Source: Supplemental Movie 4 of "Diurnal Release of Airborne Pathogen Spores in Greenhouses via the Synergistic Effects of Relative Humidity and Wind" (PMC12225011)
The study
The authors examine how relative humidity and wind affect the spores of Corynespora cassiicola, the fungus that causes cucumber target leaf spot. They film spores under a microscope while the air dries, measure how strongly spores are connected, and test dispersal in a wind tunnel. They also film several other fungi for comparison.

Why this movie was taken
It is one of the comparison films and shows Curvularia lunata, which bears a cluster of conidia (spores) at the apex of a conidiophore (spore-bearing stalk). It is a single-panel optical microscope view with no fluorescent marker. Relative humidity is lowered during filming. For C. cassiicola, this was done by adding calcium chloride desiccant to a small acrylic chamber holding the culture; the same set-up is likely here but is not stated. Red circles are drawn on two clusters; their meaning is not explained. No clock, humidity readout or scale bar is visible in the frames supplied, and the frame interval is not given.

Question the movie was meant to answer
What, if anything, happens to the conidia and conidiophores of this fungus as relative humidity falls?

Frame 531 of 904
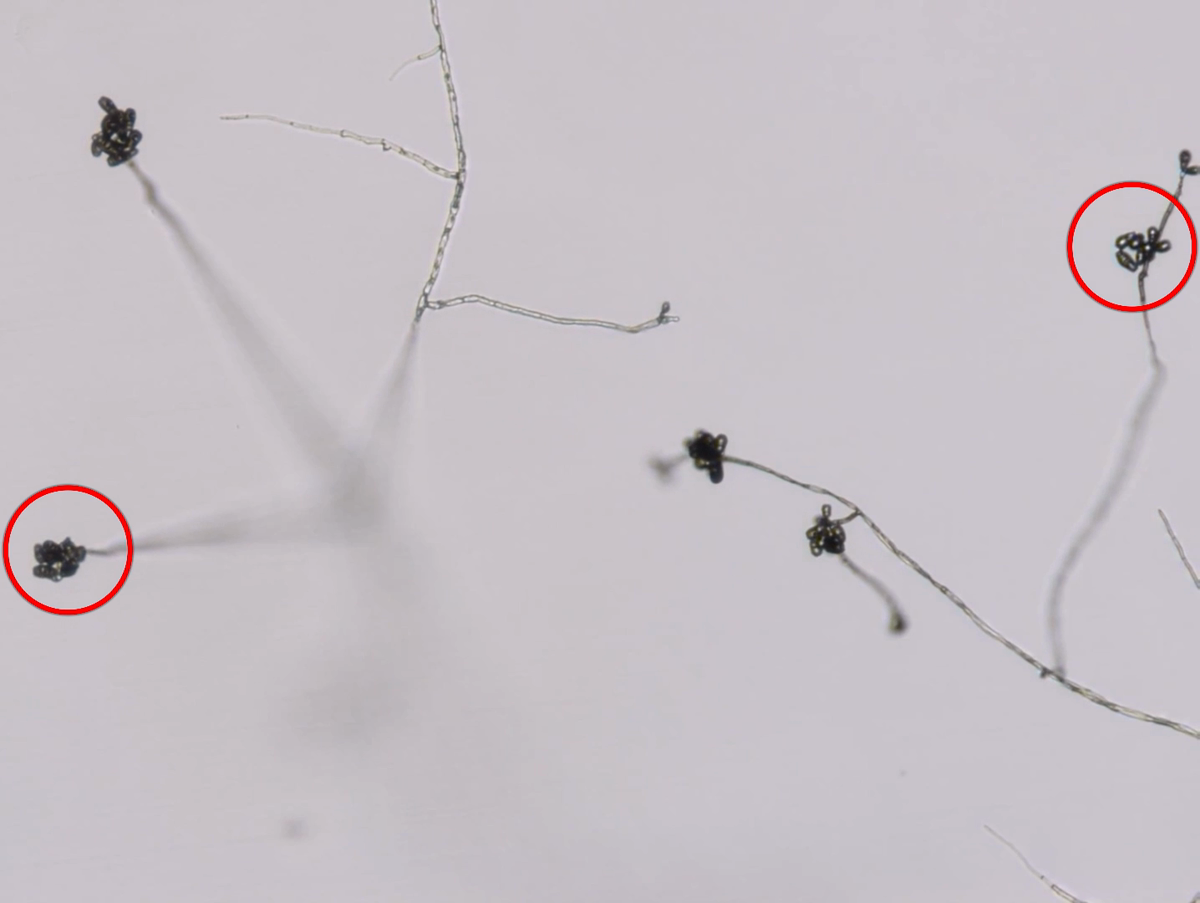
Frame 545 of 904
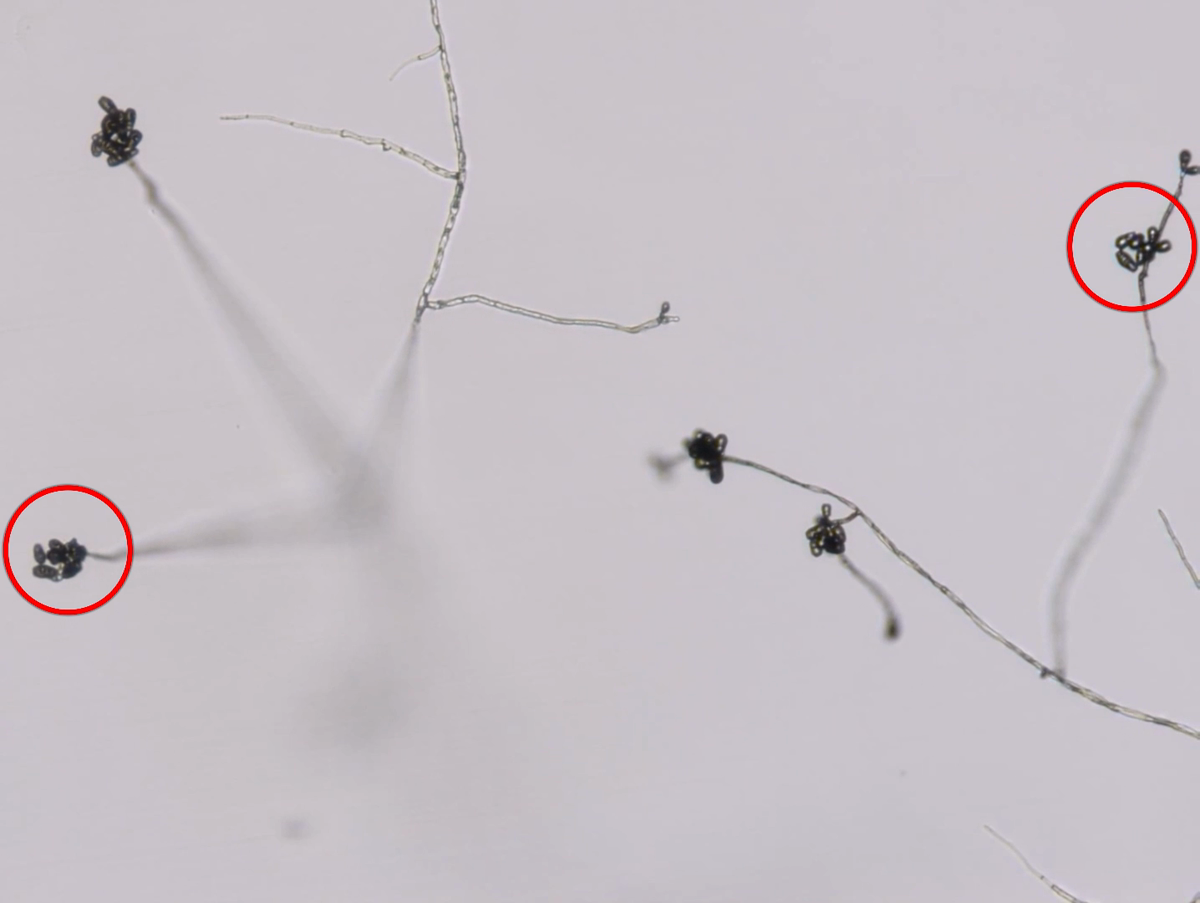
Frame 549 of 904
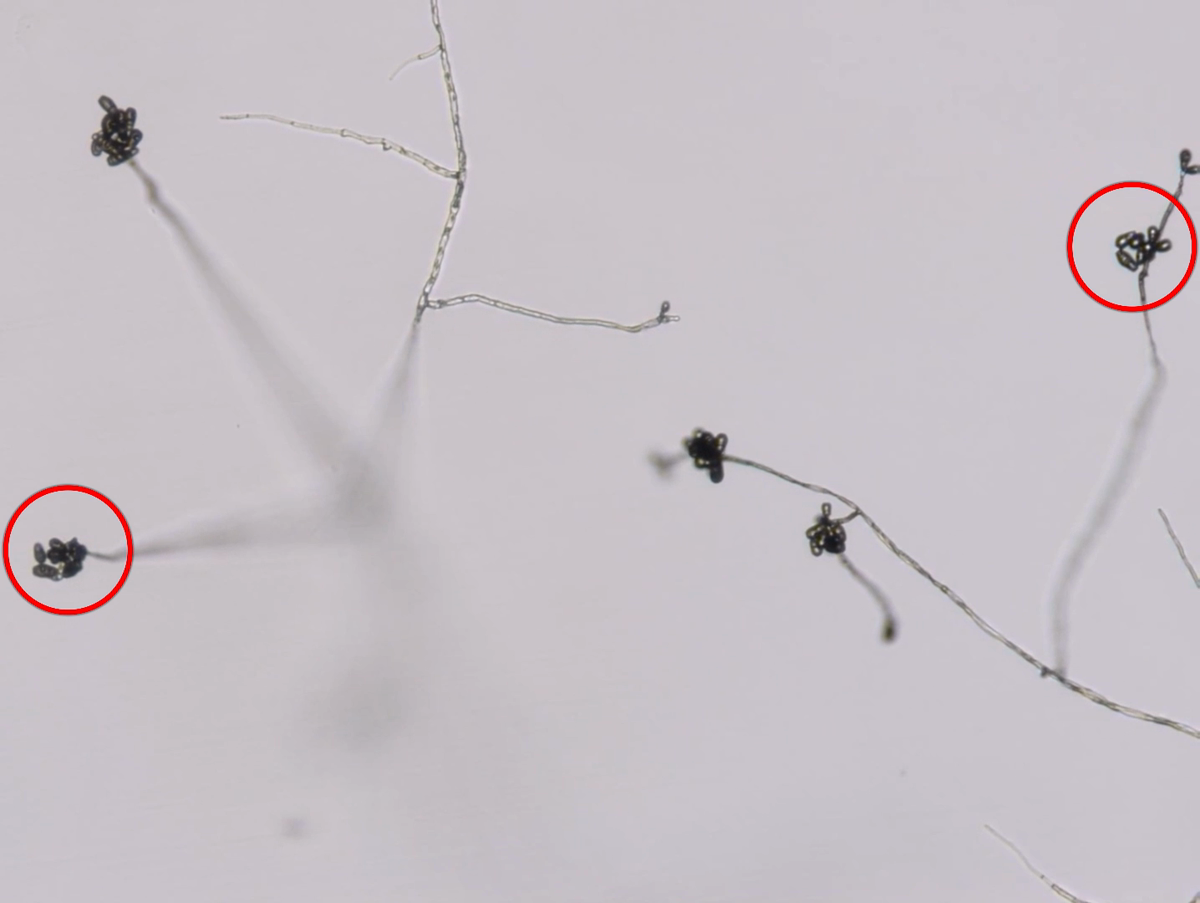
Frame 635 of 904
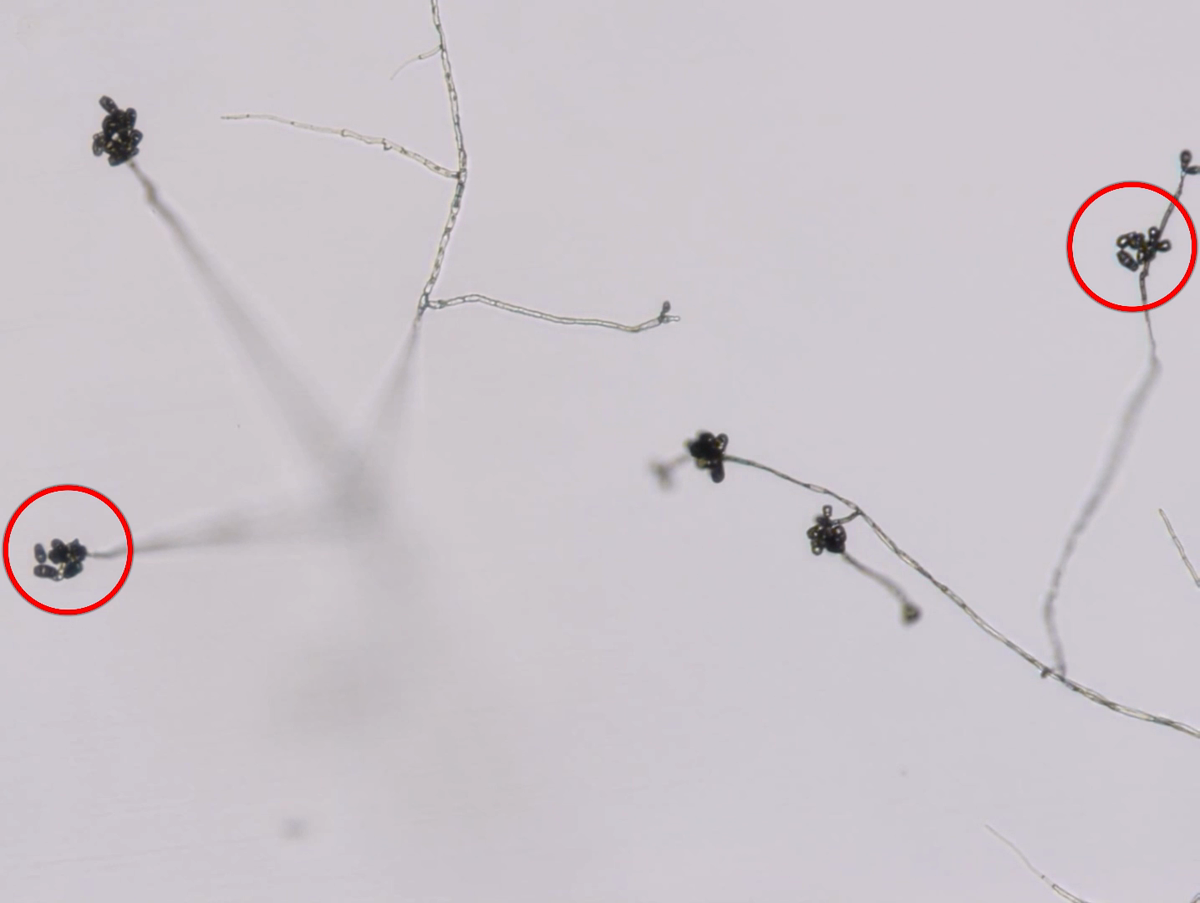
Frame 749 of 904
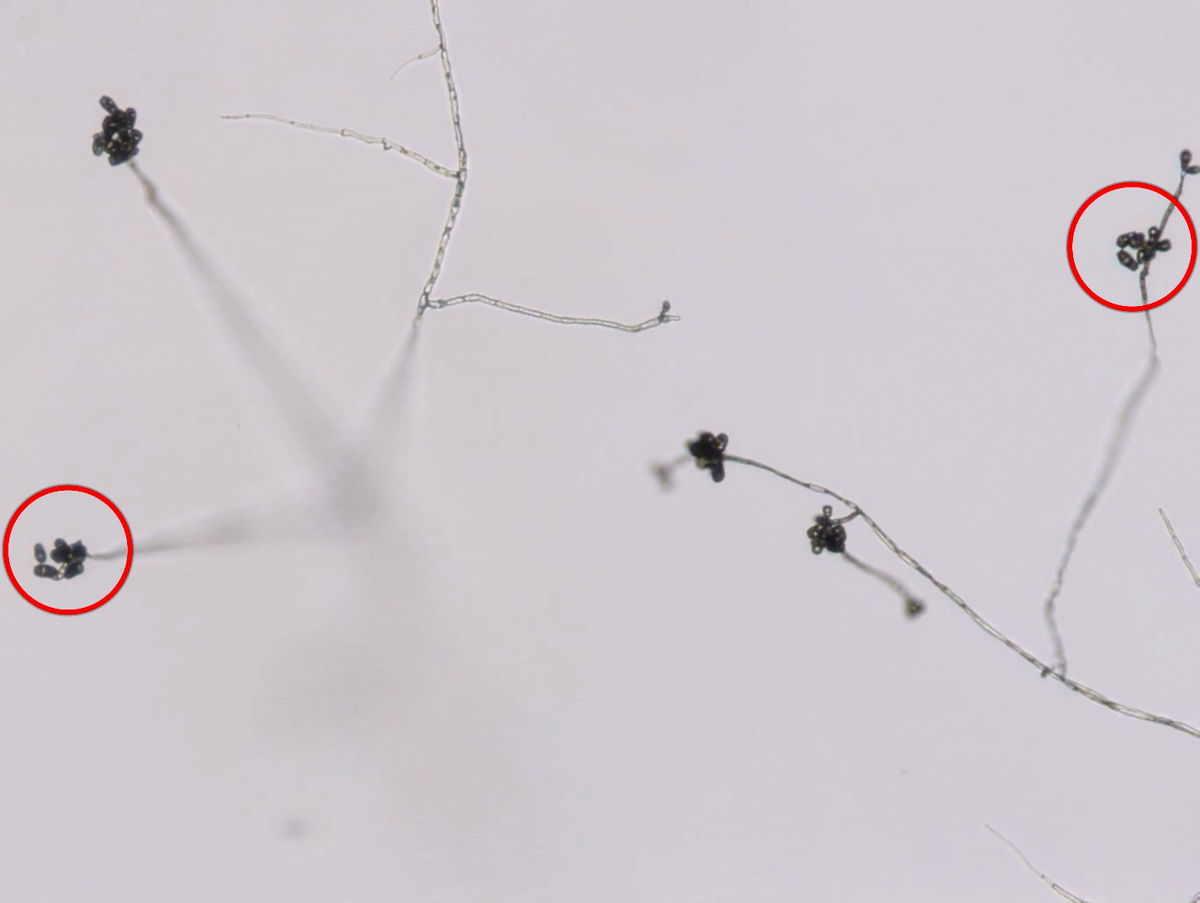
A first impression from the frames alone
Outer conidia part abruptly while the core recoils, and the gap outlasts the partial recovery. Seen: within about two frames the core jerks toward its stalk while two outer conidia stay almost still. The gap stays open while stalks elsewhere unbend and conidia regain gloss, then widens. A reversible change of viewing angle should have closed again. Inference: a contact, possibly a conidial scar, failed under tension stored by the shrinking stalk, so reversible drying became permanent loosening. The spores stay in place, which suggests a two-step process in which drying loosens and airflow removes. Other possible triggers are recoil after a gas bubble forms in a cell, electrostatic repulsion, or outer spores stuck to a nearby surface.

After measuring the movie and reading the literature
Drying stalk pulls head off stationary spores
As the air dries, one spore cluster splits: its core jerks toward the shrinking stalk while two outer spores stay almost still, probably because they are stuck to a surface of the viewing chamber, though no test in the films proves that they touch it.

Curvularia lunata carries dark conidia in a cluster at the tip of a stalk. In this film one circled cluster comes apart as the culture dries. The first reader proposed that a drying scar had snapped. No depth image or contact test exists, so the cause cannot be settled, but the pixels favour a less general one.

Between frames 531 and 533 the core moves 3.75 px, against a 95th percentile of 0.35 px per interval; the two outer conidia move about 1.1 and 0.5 px. Free stalks then relax part of the way, the middle tip returning about 19 px by frame 561 before bending further. The gap stays open and later widens, with a second jerk at 853. The separation is real and lasting. It is one event in one head.

Two things were missed. The field is jolted five times, and both core jerks follow a jolt, though three jolts do nothing. Between 529 and 533 several stalks retract together. Handling or a burst of drying may have timed the break; the Methods for the main species describe opening the film to add desiccant.

The outer conidia are also unusually still. For 370 frames after the split they keep within 0.75 px of the hypha while their core travels 6 px. Other sharp objects, including a speck, move with them through the jolts, and blurred stalks do not. The simplest inference is that they are held by a chamber surface and the stalk pulled the core away. Some results go against it: the conidia crept 1-2 px before the split, and two other still heads did not visibly split.

Companion films are mixed. In Cladosporium three of three tracked spore groups stay put while heads withdraw. In S1 one freed spore stays in place in a view that also shows sharp droplets. Botrytis looks similar by eye but tracking adds nothing. In Alternaria the chain parts moved relative to the hyphae, which speaks against a general wall effect. In S2 a free chain releases nothing.

The paper shows this head split in Figure 2J but writes that conidia "suddenly shot away" from a stationary stalk. Here the spores stay. I found no mention of wall adhesion; the chamber and junction figures S4 and S12 were not seen.

Whether a scar broke, and whether loosened spores leave more easily in wind, are untested. A focus stack, or heads kept clear of walls, would decide. The value is a caution about how release is scored in some of these films.

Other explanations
1. Scar weakened by drying, no wall involved (about 15%). For: lasting break at peak stalk retraction; S5 chain breaks without fixed parts. Against: conidia held only by the head should follow the core's later 6 px travel, and do not.
2. Mechanical shock as sole cause (about 7%; more likely as trigger). For: 2 of 2 core jerks follow shocks. Against: 3 of 5 shocks gave no jerk, and the core crept between 641 and 851 without one.
3. Changed viewing angle or focus (about 4%). Against: gap stays open through partial stalk recovery. No depth data.
4. Gas-bubble recoil (about 3%). Against: unrelated stalks retract together at 529-533; no bubble was resolved, which is weak evidence at this resolution.
5. Electrostatic repulsion (about 1%). Against: only the core moves. Charge was not measured.

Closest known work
Nearest, opened: PMC12225011, the source. Same: the movie, this head split in Figure 2J, jerking and breakage on drying, the gas-phase hypothesis. Left as new: the measured stillness of the outer spores, the core as the moving part, the shocks, and possible chamber contact.
Not opened, abstracts only: PMC10674310 (Aspergillus niger conidia adhere to test surfaces; no stalk or drying film), PMC9785730 (powdery mildew conidia collected electrostatically; different trigger), PMC5267591 (basidiospores attracted to charged plastic; different spores). Older drying-release papers on Curvularia were not available, so priority is not established.

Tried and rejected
Phase correlation in the top-left and right boxes gave near-zero shift at 527 (printed circle in one, low contrast in the other) and was replaced by template matching. The lower-right hypha template disagreed at 465 and 527 (3 px); it lies 3 px from the frame edge, so larger shifts were clipped. The stalk-tip segmentation returned nothing. A second hypha template failed. A check gave no output; rerun as a check. Blurred-stalk matches change shape, so their values are approximate. My earlier draft counted S5 as support; its tracking does not bear that out. S1 and S2 were judged by eye only.

